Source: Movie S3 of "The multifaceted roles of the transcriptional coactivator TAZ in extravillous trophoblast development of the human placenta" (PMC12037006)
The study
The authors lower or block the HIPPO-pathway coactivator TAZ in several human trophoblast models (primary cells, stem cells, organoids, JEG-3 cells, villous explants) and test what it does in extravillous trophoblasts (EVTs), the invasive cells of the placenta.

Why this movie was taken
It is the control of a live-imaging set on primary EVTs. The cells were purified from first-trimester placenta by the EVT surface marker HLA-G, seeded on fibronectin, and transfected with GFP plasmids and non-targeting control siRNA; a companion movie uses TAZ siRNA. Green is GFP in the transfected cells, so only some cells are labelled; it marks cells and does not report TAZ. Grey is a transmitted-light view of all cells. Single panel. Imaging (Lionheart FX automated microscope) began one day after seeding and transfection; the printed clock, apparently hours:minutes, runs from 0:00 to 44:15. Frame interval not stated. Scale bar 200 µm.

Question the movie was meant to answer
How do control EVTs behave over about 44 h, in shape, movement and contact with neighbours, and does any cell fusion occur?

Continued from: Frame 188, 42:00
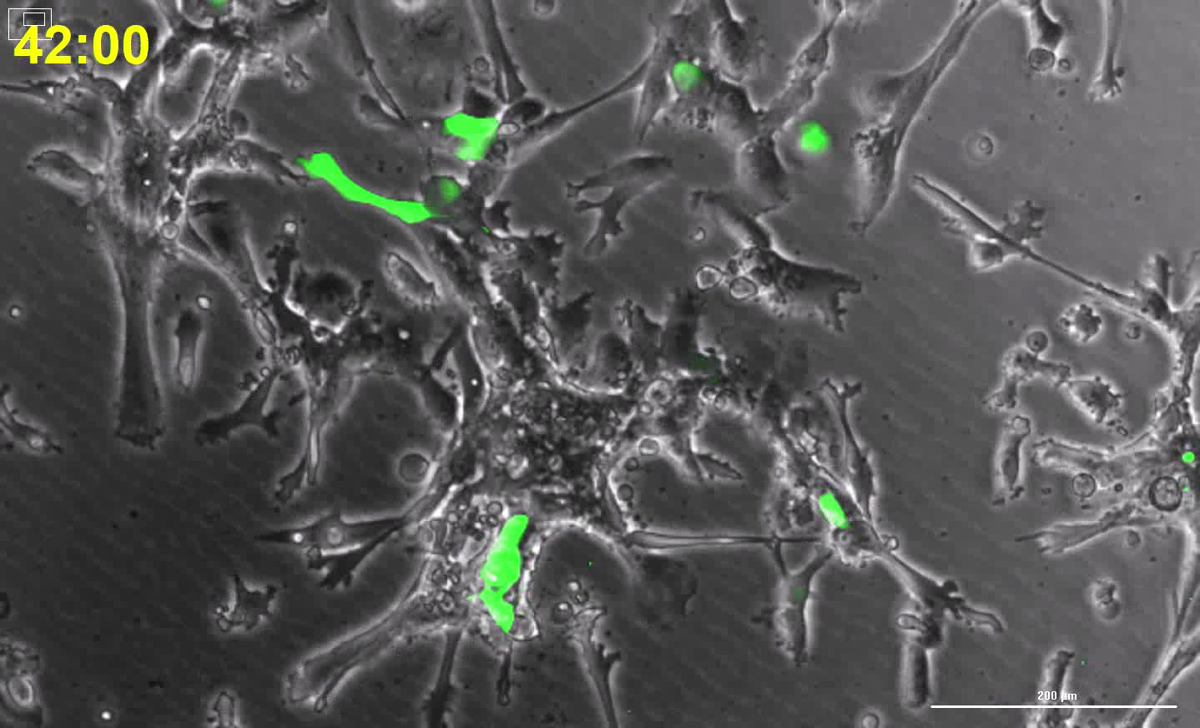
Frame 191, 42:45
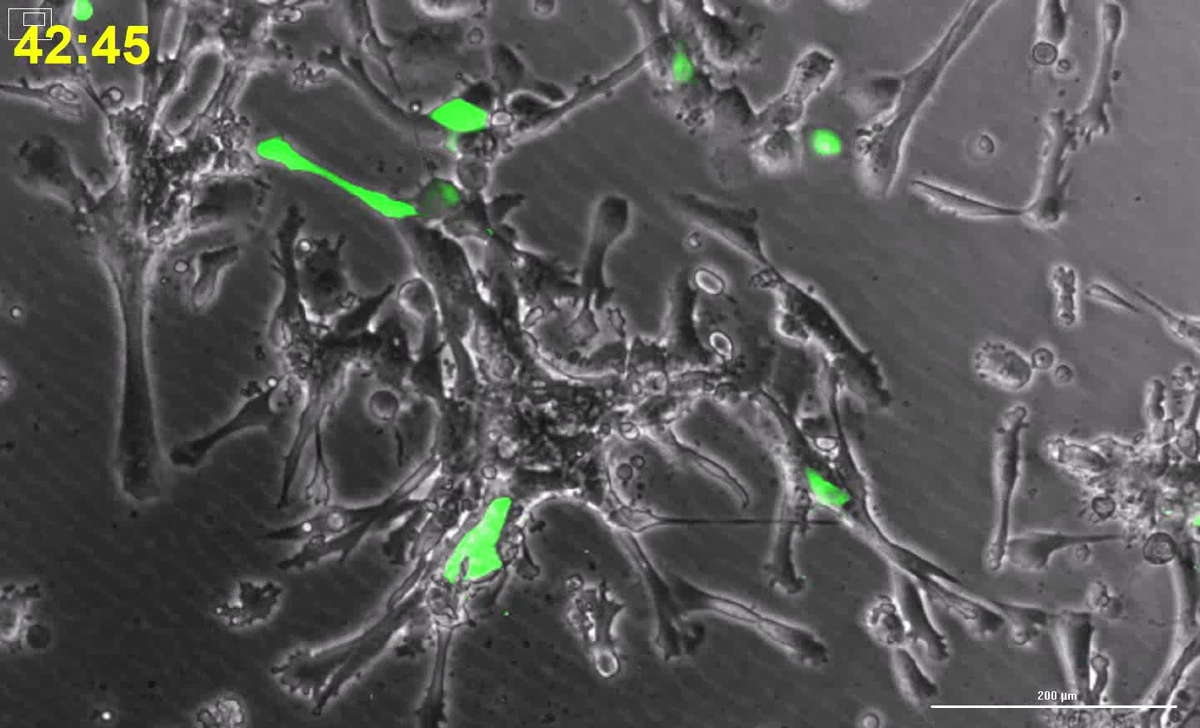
The EVTs now pull inward while the hub's edge sends cells outward. The process bridging the hub to the right-hand strand is drawn to a fine thread as its thicker part collapses into a small triangular body at the hub. This fits cytoplasm withdrawing while the far adhesion still holds. Meanwhile, unlabelled spindles reach out below the hub with broad tips, probably gripping fibronectin, and the ragged cell above the right-hand strand elongates alongside it.

The central GFP cell re-extends to roughly 140 µm: its far end advances about 35 µm toward the left cluster, while its rear follows only about 10 µm. The dim body behind stays unequal and the GFP speck remains on the strand, supporting torn-off membrane.

The lower GFP pair becomes a wedge with a slit at its base. That could be a border between overlapping cells or a forked edge of one, so fusion remains unresolved. The strand's GFP cell stays confined, and the faint patch in the strand's lower branch disappears, again favouring a focus change.

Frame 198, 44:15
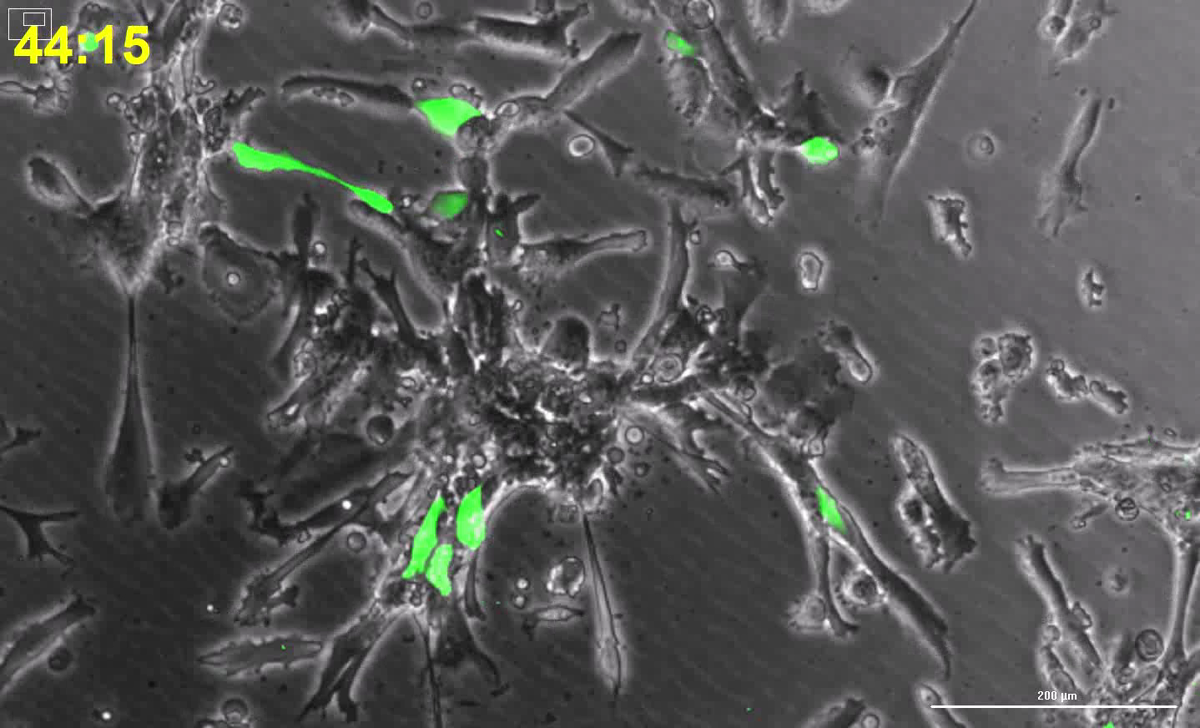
The EVTs finish by escaping the hub on stretched tails, as front traction outpaces rear release. By 43:30 one cell below the hub has pulled away on a thread, and by 44:15 a spindle there hangs by a thin neck. Another below the left cluster thins its neck similarly. The bridge to the right-hand strand weakens by 43:30 and is gone by 44:15, probably through adhesion failure and recoil.

The lower GFP pair, still one mottled outline at 43:30, separates into two main bodies by 44:15, with a smaller one beside the left. Overlap therefore explains the earlier outline better than fusion; the third body could be another cell or a lobe.

The central GFP cell advances both ends about 20 µm, leaving the dim body unequal in GFP. Across 44 hours, these control EVTs repeatedly changed shape, crawled, joined and parted, but no labelled contact convincingly showed fusion. Unlabelled clusters remain untested.

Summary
Extravillous trophoblasts crawl by extending a front, probably gripping fibronectin through integrins, and then pulling up the rear by actomyosin contraction; these molecules are not visible here. At 0:00 most cells are compact and scattered singly or in small groups. By 6:00 many have become spindles, and individual cells then alternate between compact and stretched forms without synchrony. The central GFP cell rounds, probes and turns repeatedly, its length ranging from about 32 to 145 µm, with clear net advance around 30:00-34:30 and a dumbbell shape from 40:30. Round, blebbed or briefly dim cells often recover, so none of these alone means death, although one GFP cell turns knobbly, shrinks and loses its signal (13:30-19:30) and a second follows the same course (33:00-38:15).

Contacts form and break throughout. A dense, debris-rich cluster of unlabelled cells is present by about 30:00, and chains around it become an open network by 34:30, which remodels within 45-90 minutes. By 40:30 the middle has compacted into a hub, probably by contractile pulling, while outer strands snap and bare gaps widen. At 44:15 spindles radiate from the hub, some held by thin tails, so clustered cells remain motile.

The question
Control EVTs are motile, repeatedly reshape, and make reversible contacts that become more networked and clustered with time. The movie answers this clearly (0:00, 19:30, 34:30-44:15).

It answers fusion only partly. No labelled cell convincingly fuses: partners leave without visible GFP (15:45, 21:45), the upper pair separates with unequal GFP (36:00-39:00) after looking nearly merged at 30:00, and the lower GFP group resolves into separate bodies at 44:15. The largest continuous GFP outline stays near 1,000-2,000 µm² throughout. In the companion movie of villous cytotrophoblasts, read the same way, GFP outlines grow from about 2,000 to about 50,000 µm², as expected for syncytium formation, so fusion on that scale would have shown here. Fusion among unlabelled cells, inside the hub, or before imaging cannot be judged without nuclear and membrane labels. This movie alone also cannot show what TAZ contributes; that needs the knockdown companion.

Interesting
1. The EVTs shift from scattered cells to a network and then a hub (about 30:00-44:15). Cell-cell adhesion and contractility may come to outweigh fibronectin traction, or dying cells and debris may seed clusters. I am confident of the clustering, not its cause. The TAZ-siRNA companion field also shows multicellular strands, so networking is not obviously lost without TAZ. Varying fibronectin density, inhibiting myosin and blocking cadherins would test the cause.

2. A GFP cell becomes lobed at 21:00, loses nearly half its visible GFP by 22:30, then persists as a compact body of roughly 300-450 µm² beside a moving unlabelled EVT and becomes a smooth spindle at 36:00. Riding under or over a neighbour could hide a living cell and mimic fragmentation or engulfment; a shed piece is also possible. I moderately favour survival. Confocal imaging with a membrane dye and a death marker would separate these.

3. The central GFP cell leaves a GFP speck on a strand at 42:00, apparently still there at 44:15. Torn membrane or migrasome-like release could hand material to neighbours without fusion. I am moderately sure of the shedding, with only one example. Membrane-GFP, tetraspanin labelling and high-resolution imaging of retracting tails would test it.

